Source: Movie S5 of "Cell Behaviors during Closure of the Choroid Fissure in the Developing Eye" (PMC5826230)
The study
The authors use confocal imaging of living zebrafish embryos to study the choroid fissure, a transient opening along the ventral retina and optic stalk that normally closes during development. They examine the cells lining the fissure and the periocular mesenchyme (POM), a loose array of cells of neural crest and mesodermal origin around the eye.

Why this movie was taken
To view POM cells in and near the fissure, along with the surrounding eye. The embryo is Tg(β-actin:HRAS-EGFP)vu119, in which all cells carry membrane-targeted GFP (green), so colour does not distinguish POM from other cells. No treatment is mentioned. Single panel; each frame is a projection of confocal sections covering 18 µm. Timing is uncertain: the caption gives 10 min between frames (about 20 h for 121 frames), but a figure legend describes a 12 h movie from 26 to 38 h post-fertilization. No scale bar or clock is visible in the first and last frames.

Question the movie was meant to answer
What do POM cells do in the choroid fissure over time, and how, if at all, do they relate to the retinal cells on its two sides?

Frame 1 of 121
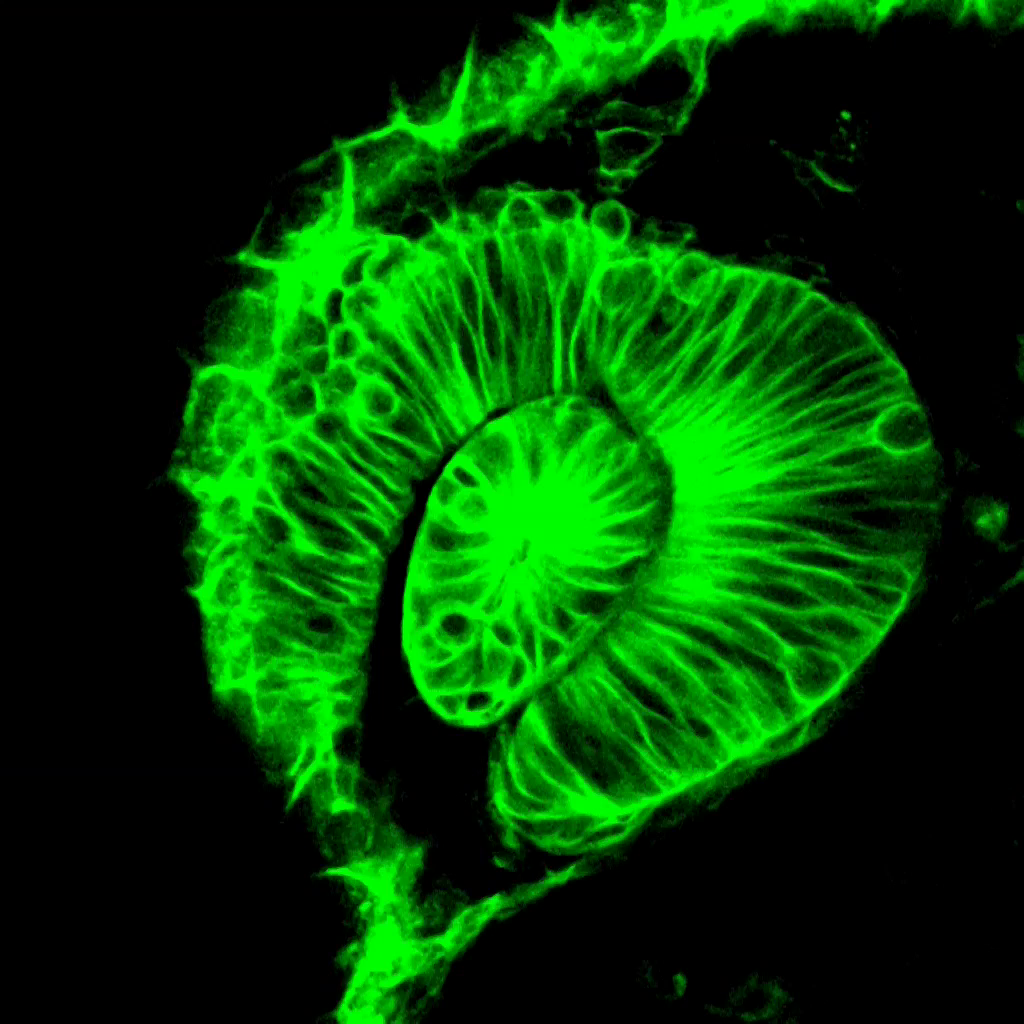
This is a zebrafish optic cup about a day into development, cut so that the lens, the neural retina and the gap we take to be the choroid fissure appear together. Membrane GFP outlines every cell, so POM can be recognised only by position, shape and behaviour. The retina is a pseudostratified neuroepithelium: its thin cells span from a basal face at the lens to an apical face at the outer rim, where several large rounded profiles are probably progenitors rounding up to divide. The lens is already a compact mass of cells converging on a dense centre, consistent with early fibre differentiation.

The retina does not yet enclose the lens. Its two margins remain apart ventrally, and the cells of one margin fan around a blunt, curved lip. The space between them looks mostly empty, with irregular tissue, plausibly POM and surface ectoderm, gathered at its outer mouth and a thin strand running beneath the lip.

In other work, POM entering the fissure contributes to the hyaloid vessels and is thought to help remodel the basement membrane before the lips fuse. The movie asks whether POM cells move in, stay or pass through, and whether they contact the retinal cells on each side.

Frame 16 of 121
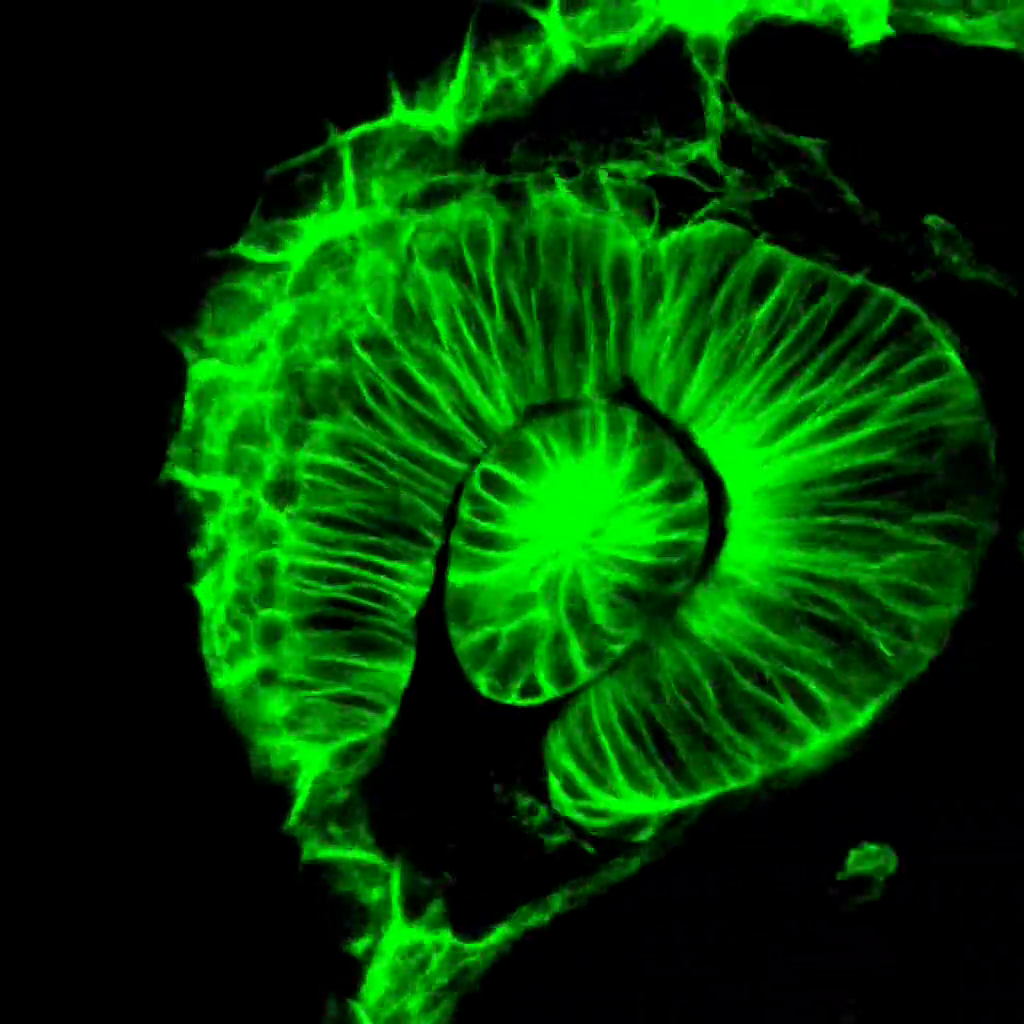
The fissure lips have not moved toward each other in these 15 frames; the first change at the gap is a build-up of cells. A few scraps of membrane against the tip of the blunt lip grew, over roughly the first ten frames, into a small cluster of irregular profiles beside that lip. These are probably POM cells, although they could have entered the optical section from another depth. On the dorsal side of the eye, away from the fissure, the sparse cells, one of them rounded at first, have given way to stretched, branching cells that link the retina's outer surface to the overlying tissue, as expected of migratory mesenchyme. Isolated cells elsewhere appear and vanish, so POM is moving through the plane.

The retinal progenitors keep cycling: rounded cells appear at the apical rim and are gone within a few frames, supporting the mitosis reading. The opposite margin now ends in a smoother, columnar lip. The lens looks rounder, its cells more uniformly radial, and the space behind it wider, consistent with continued fibre elongation and early vitreous space, though drift in depth may contribute.

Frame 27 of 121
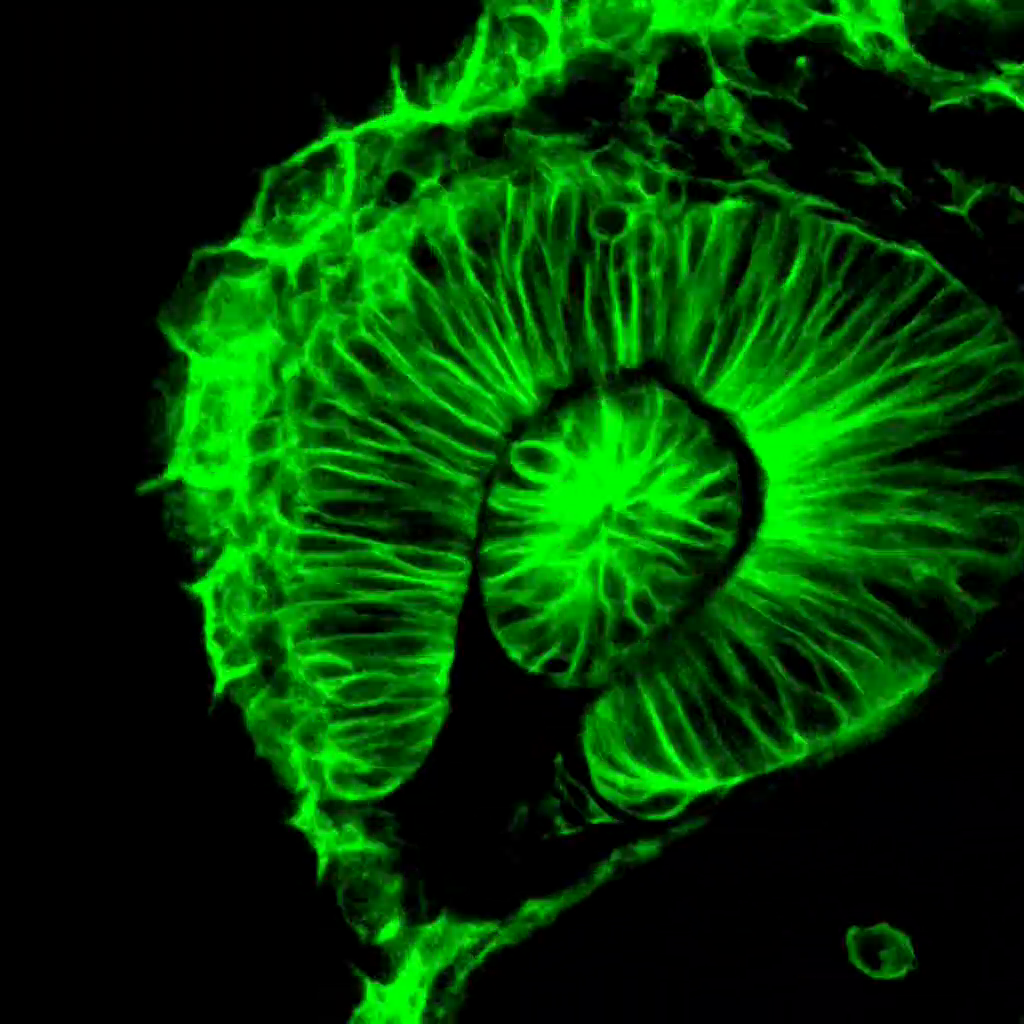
The mesenchyme at the fissure is staying near one lip and changing shape, with no sign yet of the lips fusing. The irregular profiles beside the blunt lip have shifted and faded between frames; they now include a narrow, pointed outline close to the lip, its tip directed into the gap toward the lens, with a fainter profile farther out in the gap. This probably reflects POM cells extending processes along the retinal basal surface, though contact cannot be established in a projection. The opposite lip is now a clearer, rounded columnar edge, and the gap is narrower by roughly a seventh, although that lip's outline also sharpened as the plane changed. On the dorsal side of the eye, more branching cells occupy the once sparse space, suggesting that POM is still accumulating there.

Proliferation continues in both epithelia. Retinal cells round up and disappear again, including neighbouring rounded cells near the opposite lip that could be dividing cells or new daughters. The lens does likewise: one rounded cell appears and is lost, then another persists on the other side. These are probably mitoses, so some lens cells apparently still divide alongside fibre differentiation.

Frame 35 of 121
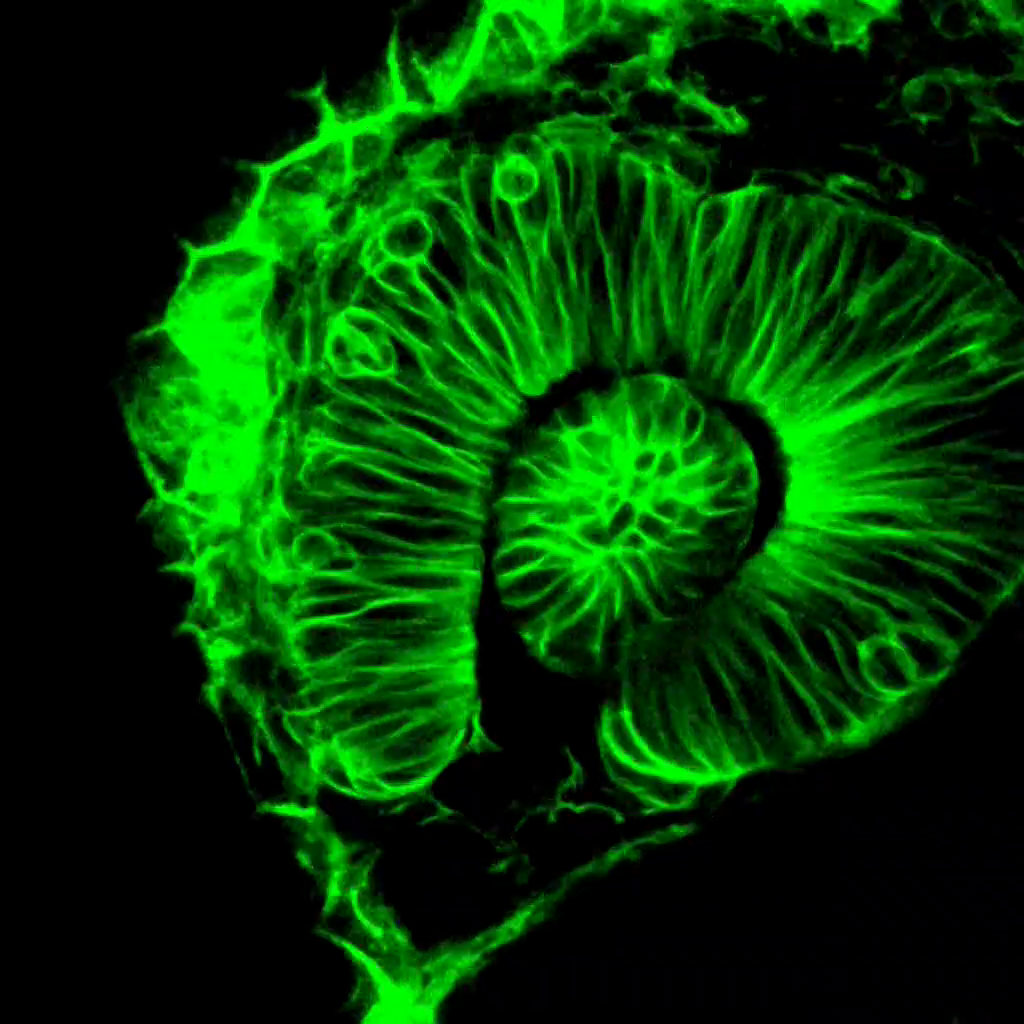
The mesenchyme is no longer confined to one lip: thin, branched processes now reach across the mouth of the fissure, and a small pointed profile sits against the inner corner of the opposite lip. They come from both sides. The cluster beside the blunt lip branched out into the gap, while a separate faint outline, lying under the tip of the columnar lip from the start of the interval, became a branching cell; over the last frames the two sets of processes approached or joined. POM cells are probably extending protrusions along and between the two retinal margins, though some fragments may be parts of cells lying at other depths. The lips themselves have come only slightly closer and remain well apart, so mesenchymal spreading is preceding any closure here.

Retinal divisions are now especially frequent. Near the apical surface a cell rounds up, and within a few frames paired rounded profiles lie in the same region, probably new daughters; another pair lies on the blunt-lip side. One pair then shows bright internal membranes, which could mark a new division interface or, less likely, a dying cell.

The lens centre now shows small polygonal outlines instead of a convergence point, perhaps fibre cells cut more end-on as the depth drifts.

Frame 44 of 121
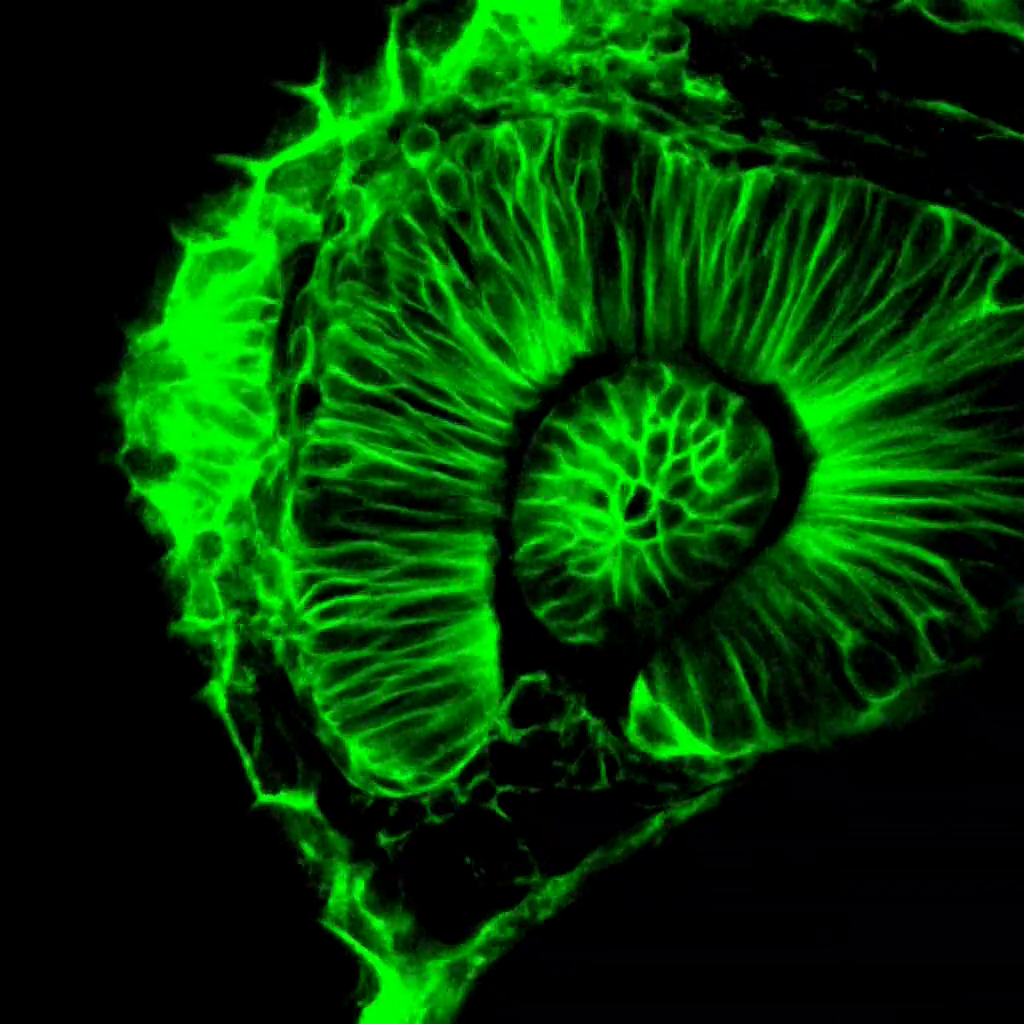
Mesenchyme is now filling the fissure while the retinal lips stay about as far apart as before. The small profile against the columnar lip put out a process toward the lens, which arched and then became a rounded membrane loop bordering that lip. Beneath the tip of the same lip, a cell rounded up for about four frames and was replaced by small loops and branches, probably a POM cell dividing in place, though it could have moved through the plane. Between these and the blunt lip, sparse fragments have become a mesh of branches and small loops, most of it added in the second half of the interval. Probably POM cells are entering and linking up. Some loops could be early hyaloid vessel spaces, but membrane GFP cannot separate a lumen from a cell body.

At the blunt lip, the slender curved cells gave way to a bright, thicker profile that briefly rounded and is now wedge-shaped. It may be a lip cell dividing or changing shape, or a POM cell pressed against it.

Retinal cells still round up transiently at the apical surface. Along the outer retina above the columnar lip, POM now includes a flattened, elongated cell. Lens cells have arranged around a small open-centred rosette, although depth drift could contribute.

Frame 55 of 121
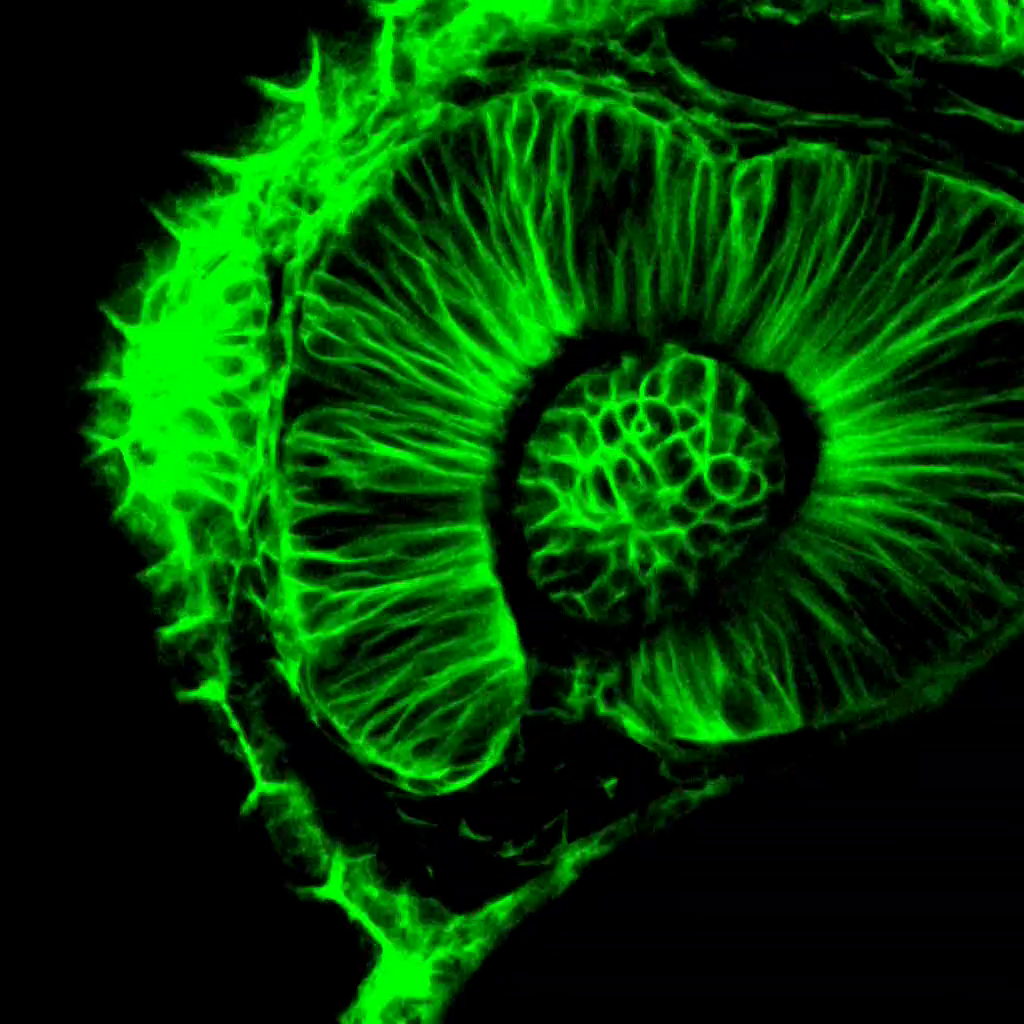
The fissure narrows further, by about a fifth in this interval, mainly because the columnar lip bulges toward the blunt one, while the mesenchymal mesh between them has been remodelled. The large loop beside the columnar lip first widened into an angular space, then broke into fragments around the middle of the interval. A compact cluster now sits against the blunt lip, with thin strands reaching the columnar lip, and the mesh below is sparse. POM cells probably retracted or moved on, so the filling was not stable; depth drift could also remove cells from view.

The wedge at the blunt lip rounded up, then gave way to ordered columnar cells. This favours a dividing retinal lip cell over a POM cell.

Apical roundings elsewhere were brief, one followed by paired profiles, probably daughters. Along the dorsal and placode-facing sides of the outer retina, cells have flattened into thin parallel layers; some may be spreading pigment epithelium as well as POM. The lens is now a mosaic of polygonal profiles, consistent with fibres or epithelium cut end-on, and includes a new rounded cell.

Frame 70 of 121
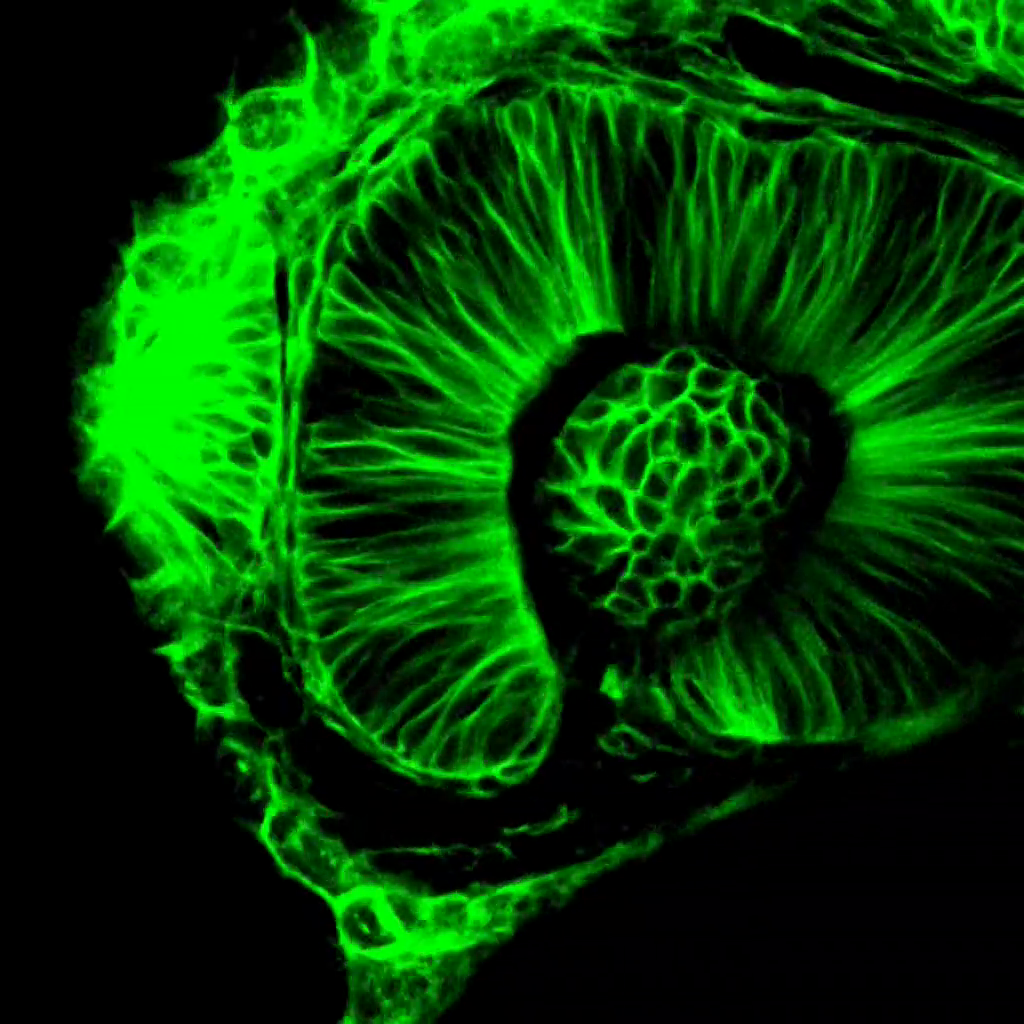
The fissure narrows only slightly here, by about a tenth, and its lips stay clearly separate. Its mesenchyme reorganises instead. Strands briefly reached from the blunt-lip cluster toward the columnar lip, then withdrew into a compact wedge that became a narrow upright profile and finally a small bright body, leaving the space beside the columnar lip largely clear. Probably POM cells retracted or moved out of view, so contact between the lips through mesenchyme looks transient. At the fissure mouth, a small loop persists beneath the blunt lip, while scattered fragments have given way to longer strands running between the columnar lip and the surface tissue, perhaps flattened POM. A thin layer also lies along the outer face of the columnar lip, possibly pigment epithelium or POM spreading over it.

Both lips keep dividing. In the blunt lip, a rounded cell and then enlarged outlines gave way to slender columnar cells; near the tip of the columnar lip, a cell rounded up, was followed one frame later by two smaller profiles, and was gone soon after. Retinal apical roundings elsewhere were frequent early and sparse now. Lens cells also rounded transiently, before forming a more regular polygonal mosaic; continuing depth drift may explain much of that regularity.

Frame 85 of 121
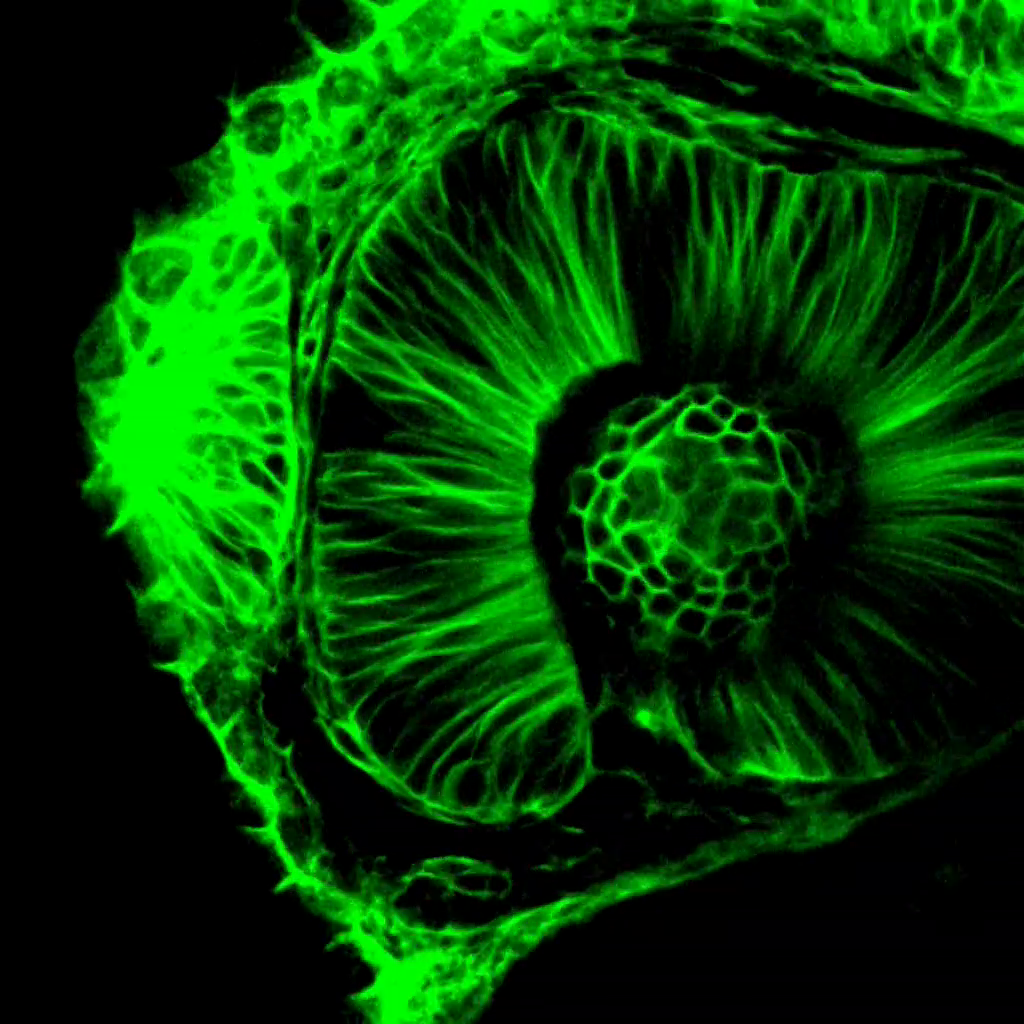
The mesenchyme is bridging the fissure again, so the earlier clearing was not a final exit, and the lips have drawn closer by about a fifth. Within a few frames thin strands linked the small bright body to both lips, and several thicker upright processes soon occupied the gap. These thinned, leaving a compact body near the blunt lip, a strand sloping along that lip's edge and fine processes reaching the columnar lip. POM cells are probably extending and retracting protrusions while staying near both retinal margins, although some processes could belong to the lip cells themselves; the projection cannot prove contact. Beneath the columnar lip, the strands have opened into flattened, oval outlines, perhaps spreading POM or a vessel space.

Mitoses recur in both lips. Early on, paired rounded profiles formed near the tip of the columnar lip while a bright rounded cell appeared and vanished in the blunt lip; later another cell rounded up briefly in the blunt lip, and a rounded profile now lies near the columnar lip's outer surface.

The lens now shows a rim of small polygonal cells around larger, fainter central profiles. This may be epithelium surrounding fibres, revealed partly by depth drift.

